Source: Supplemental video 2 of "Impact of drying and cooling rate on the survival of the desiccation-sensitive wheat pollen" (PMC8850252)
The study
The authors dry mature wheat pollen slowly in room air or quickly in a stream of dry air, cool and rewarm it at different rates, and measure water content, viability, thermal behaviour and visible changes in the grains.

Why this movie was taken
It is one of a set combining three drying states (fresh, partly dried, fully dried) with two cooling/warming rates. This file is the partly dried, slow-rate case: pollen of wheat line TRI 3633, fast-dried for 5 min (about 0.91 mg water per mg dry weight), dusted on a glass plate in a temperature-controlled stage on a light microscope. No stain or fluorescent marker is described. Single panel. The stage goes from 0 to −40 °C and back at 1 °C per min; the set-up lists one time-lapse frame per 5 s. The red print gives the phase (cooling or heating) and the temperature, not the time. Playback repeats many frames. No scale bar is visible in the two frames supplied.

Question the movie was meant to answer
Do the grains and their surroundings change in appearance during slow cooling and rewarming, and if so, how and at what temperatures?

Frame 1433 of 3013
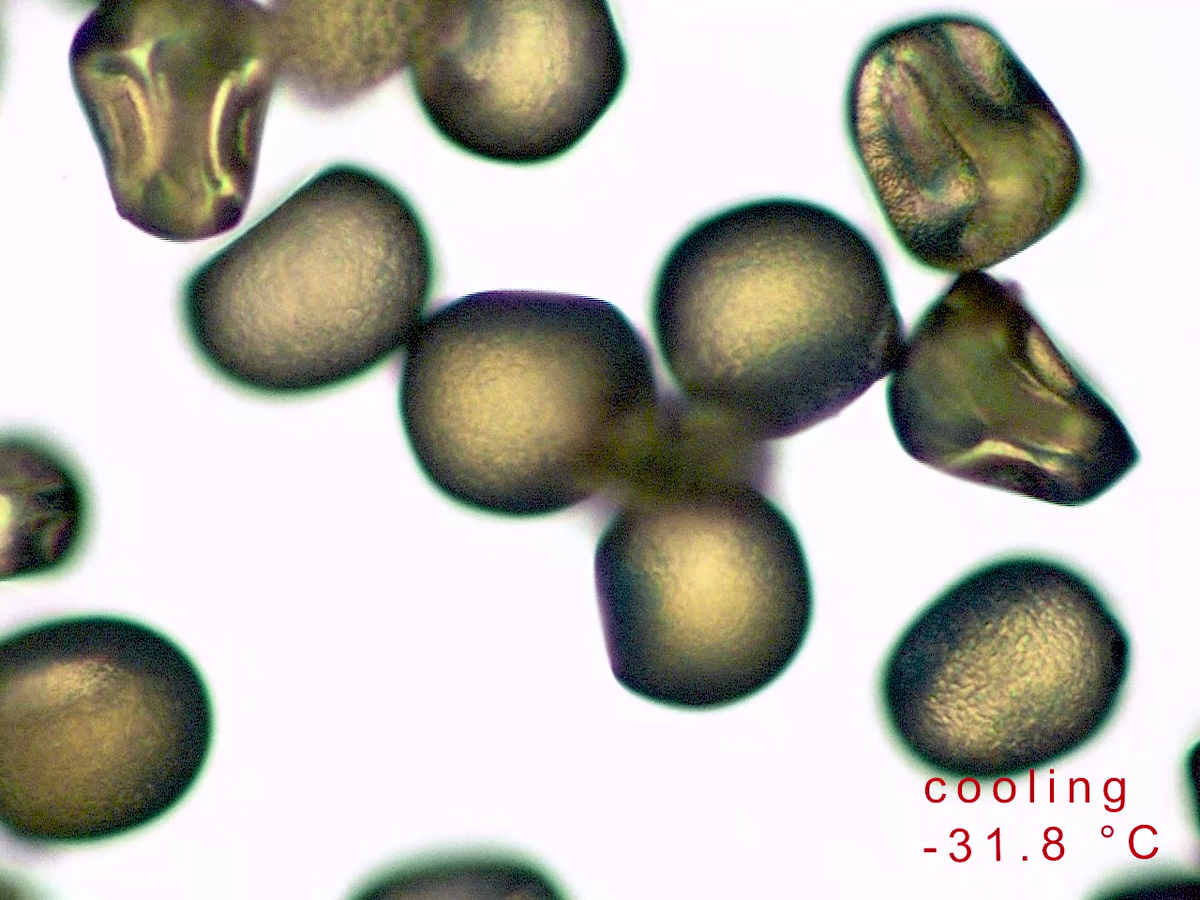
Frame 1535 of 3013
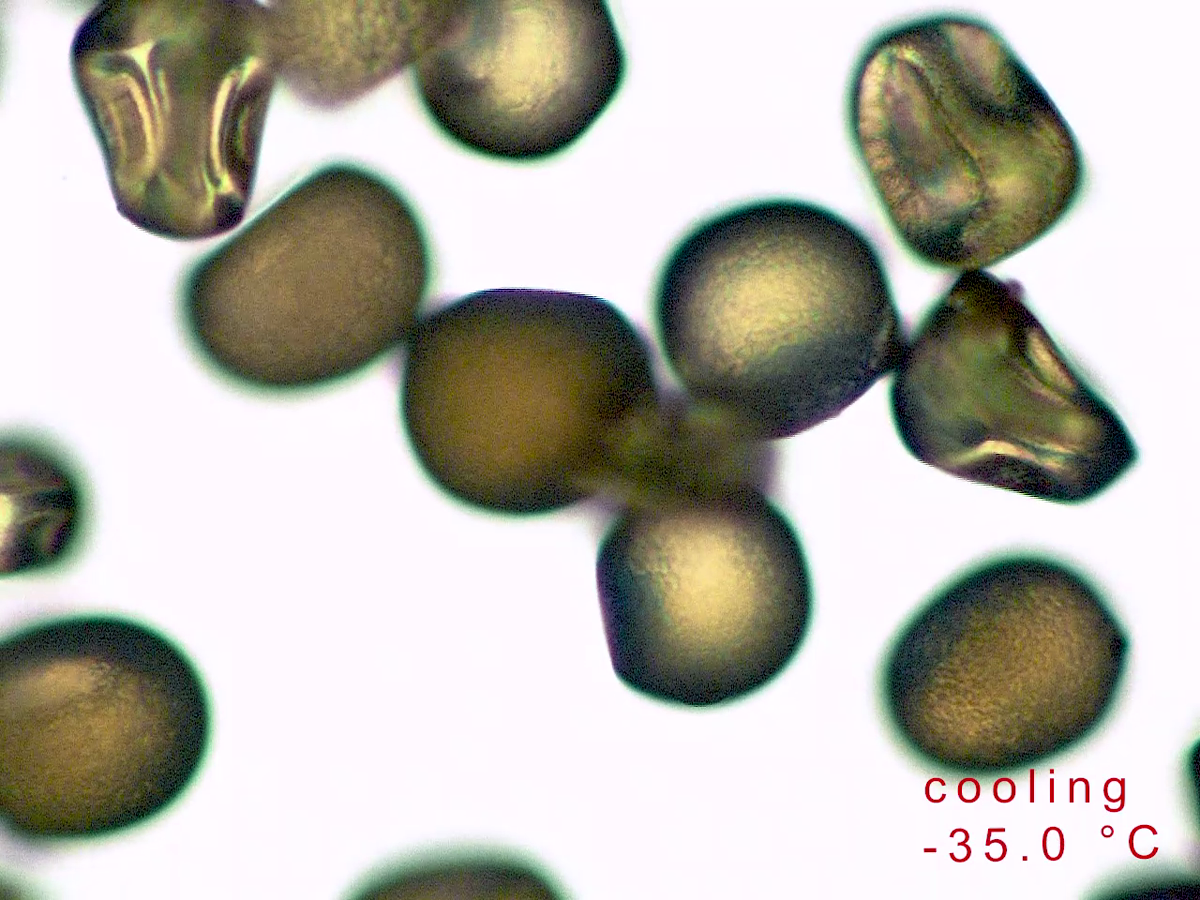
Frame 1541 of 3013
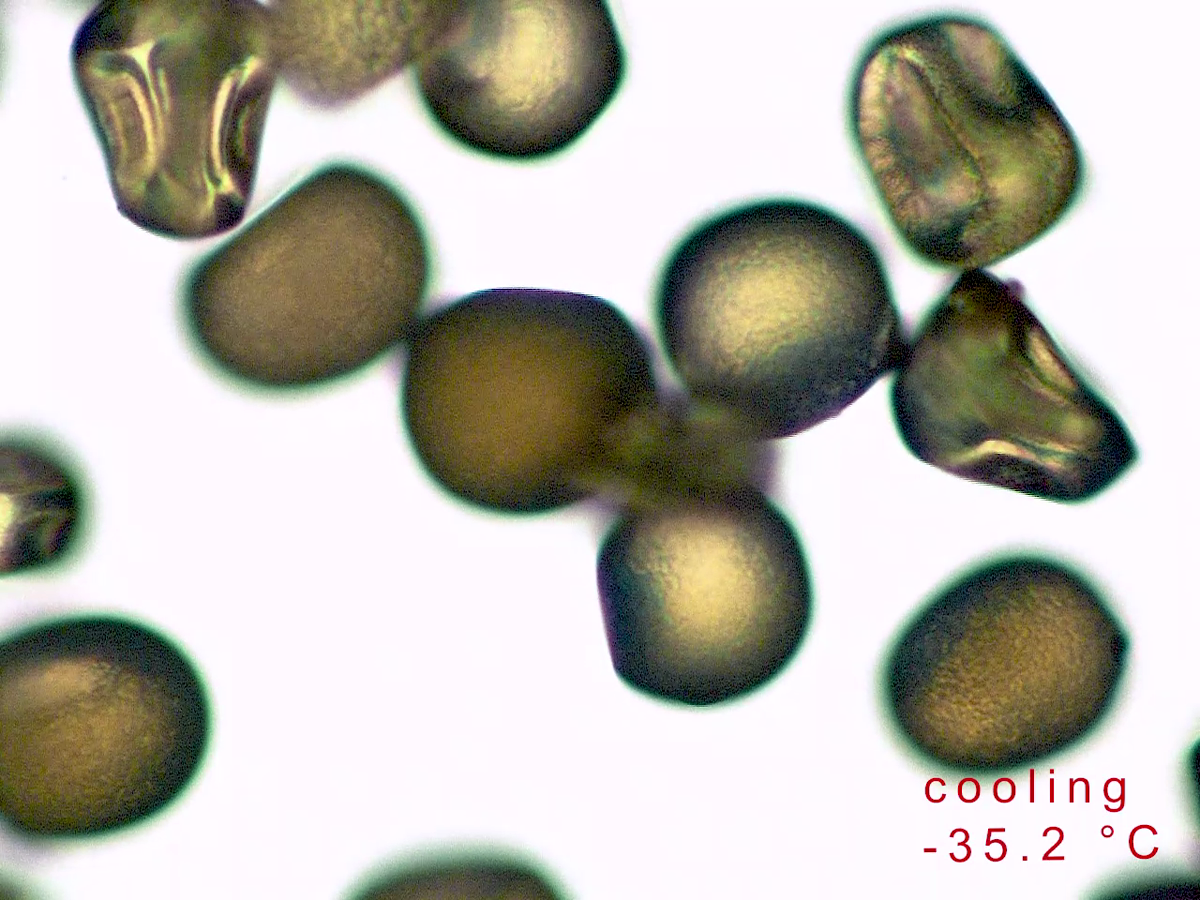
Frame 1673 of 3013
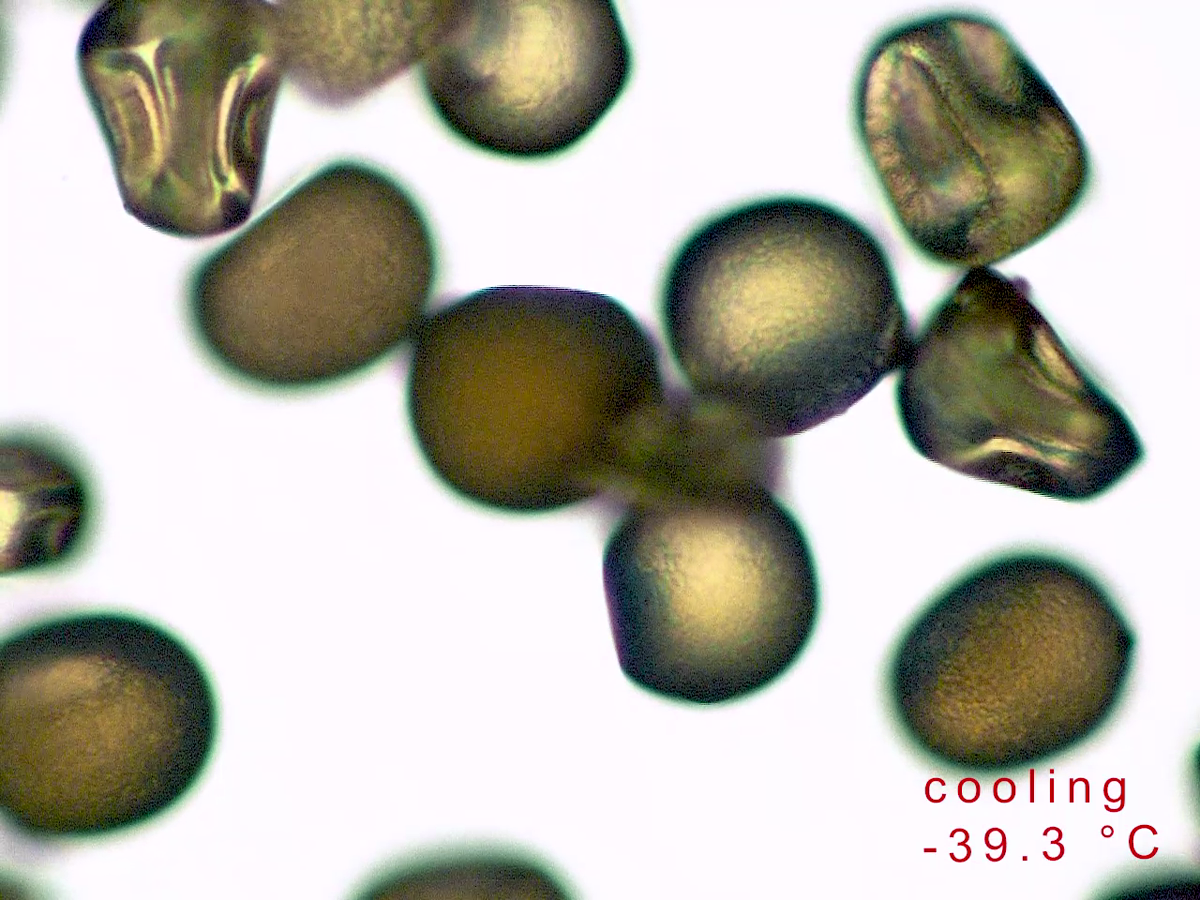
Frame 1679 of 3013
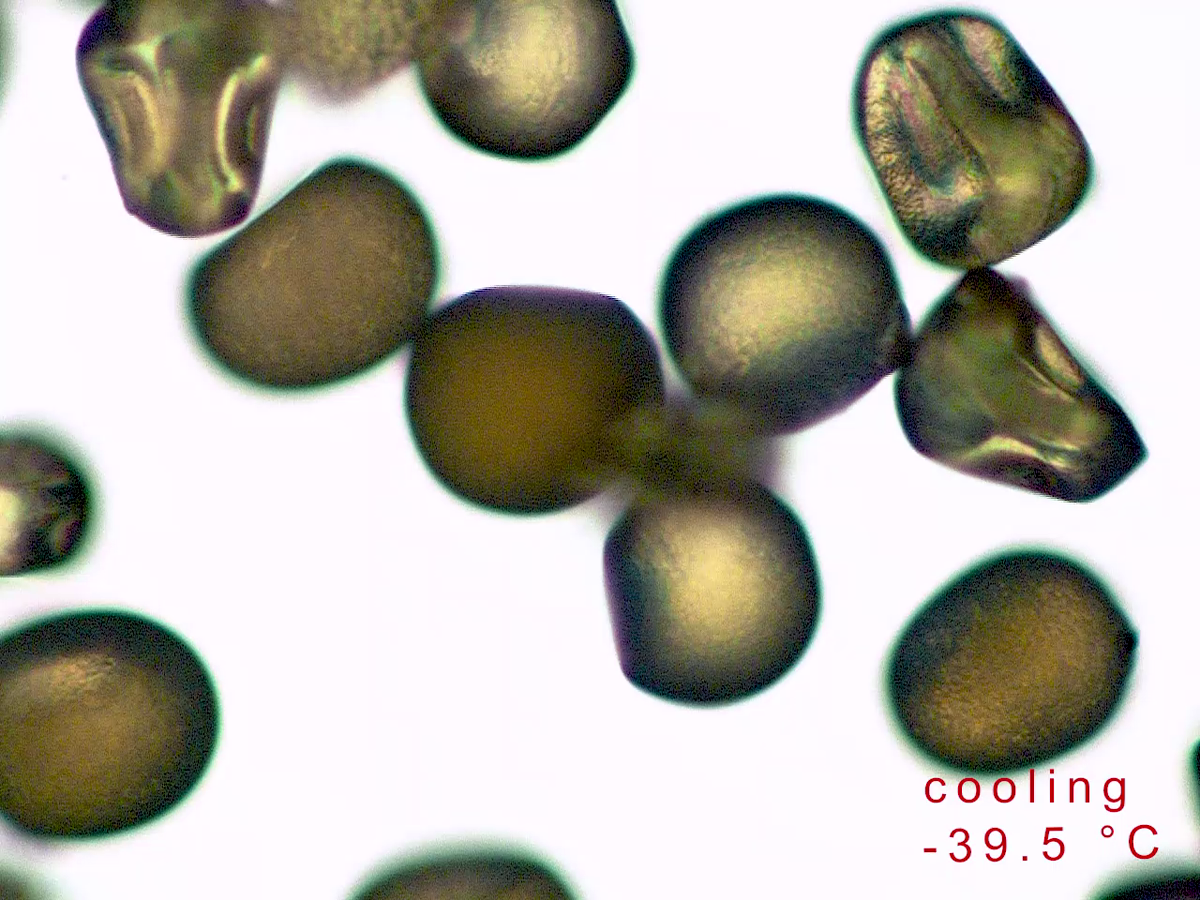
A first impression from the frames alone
Freezing has two stages: an abrupt step, then many minutes of further darkening that continues at constant −40 °C and into early rewarming. Seen: each grain dims abruptly between −31.5 and −33.8 °C, then keeps darkening through cooling, the −40 °C hold and warming to about −30 °C. Never-darkened and folded grains do not follow, so lamp or focus changes are unlikely causes. Established: a single ice burst in a supercooled compartment normally finishes in seconds, and ice left at low temperature can coarsen. Inference: the slow stage may be ice coarsening, leftover sap freezing slowly from a viscous remainder, or gas-filled voids opening. If it is continuing ice damage, hold time near −40 °C and slow rewarming could matter for survival, not only the nucleation event.

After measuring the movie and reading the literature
Frozen wheat pollen keeps darkening after its flash
In one movie of slowly frozen, partly dried wheat pollen, four of four measured frozen grains dimmed in one sudden step and then kept fading for many minutes before rewarming; the cause is untested, and part of the apparent fade at −40 °C is a cut in the film.

A supercooled grain flashes dark when it freezes because ice scatters light. Does anything optical continue afterwards? In this movie, yes, in 4 of 4 measured frozen grains. But two parts of the original claim fail. The striking drop during the '−40 °C hold' is a cut: between frames 1771 and 1777 all four grains dim together and the field jumps 5.25 px, against 0.22 px scatter. And the printed temperature runs smoothly across that cut, with fewer frames per degree on heating than cooling, so it was probably laid over edited film (inferred). Darkening at truly constant −40 °C and its continuation 'to −30 °C' are therefore not securely timed.

What stands is seen before the cut. Each grain drops within one sample at printed −31.6 to −33.7 °C, then fades by 0.7-3.3% per nominal minute on cooling and 4-11% just before the cut, while unfrozen and folded neighbours change by under 1%. Linearising the grey scale or using red light changes nothing essential. The flash is only 27-43% of the final dimming; 50-78% is complete before the cut.

The wider claim is weaker. A second, deeper darkening follows the flash in 3 of 3 other movies with freezing, but a clear gradual fade over minutes appears in only one, in 3 of 7 fresh grains, mostly during printed warming; all seven barely change in the hold. Two of two fully dried movies show none.

The cause is untested. Coarsening of fine ice is the best account (about 50%): later-freezing, colder grains fade more (fresh grains, Spearman −0.89, n = 7), and blackening takes seconds on fast rewarming. Against it, the fade quickens as the print reaches −40 °C, and freezing order is confounded with time since freezing. The paper's calorimetry offers a rival: 5-min dried pollen releases heat from about −35 to −48 °C on cooling and shows a small exothermic feature near −30 °C on warming, so extra freezing could darken grains. Voids remain possible, since surface ice vanishes as fresh grains blacken.

The paper already reports darkening and later blackening, calls the latter abrupt and favours re-crystallisation; oocyte work gives the same warming-rate logic. New here is only that, in four grains of one movie, blackening is gradual and starts before warming, and that the sharpest blackening in Supplemental video 1 falls on a splice. Uncut recordings with logged stage temperature and holds at −35 and −40 °C, paired with cryo-Raman or cryo-SEM, would settle the cause.

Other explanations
1. More water freezing after the first burst, including devitrification on warming. About 27%. For: Supplemental Fig S2 (line 'Ferrum', not this line) shows for 5-min flash-dried pollen a broad cooling exotherm from about −35 to −48 °C, and on warming a small exothermic feature near −30 °C, labelled 'revitrification', close to where this movie reaches its minimum. Against: the bulk exotherm can simply be many grains freezing one by one; 3-step evidence per grain is lacking.
2. Vapour loss of ice leaving air-filled voids, or gas bubbles. About 18%. For: surface ice on fresh grains vanishes between printed −32 and −28 °C as they blacken. Against: blackening in seconds with surface ice still present in MOESM3; isolated grain area about 46,900 to 45,900 px over 1681-2101, only −2%, though voids need not shrink the grain.
3. Gain, lamp, focus or drift as the whole cause. About 3%. Whole-image steps of 3-5% exist (1495, 1681, 1855, 2101) but cancel in the ratio; neighbours are flat.
4. Editing. Certain for the 1771-1777 drop (11-14% of total dimming); cannot explain 1500-1771.

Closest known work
Nearest: PMC8850252 (opened, the source): same grains, two darkenings, re-crystallisation proposed. Left as new: in 4 of 4 measured grains of this one movie the second darkening is a gradual fade that starts straight after the flash.
PMC3338624 (opened in passages): mouse oocytes; ice formed on cooling recrystallises on warming, at higher temperature when warming is faster. Same logic; differs in cell, cryoprotectant and no pre-warming fade in the passages read. It cites Seki & Mazur 2008 on kinetics of intracellular ice recrystallisation, which by title may already hold timed darkening; not found, not read.
PMC5042431 (opened in passages): mouse embryos, abrupt flashing only.
PMC4000207 (opened in passages): nematodes, sudden darkening plus crystal sizes; no slow optical stage.

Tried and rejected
Absolute grey level (gain steps) replaced by ratio. Display scaling as cause of the quickening: rejected, it survives sRGB linearisation and the red channel. Focus/drift as sole cause: neighbours flat. Simple 'colder freezing means faster fade': kept only as a trend, because time since freezing is confounded. MOESM1 tracking fails after 2071 and MOESM3 tracking after its title card; those numbers not used. MOESM4 hold fade (0.50 to 0.44) confounded by exposure (folded grain 0.41 to 0.48). MOESM6 brightness series was cut off in the output; judged from its sheet. Searches for pollen, isothermal darkening and bubbles found no closer paper. Not possible here: crystal size, ice mass, voids, true stage temperature, viability after holds.

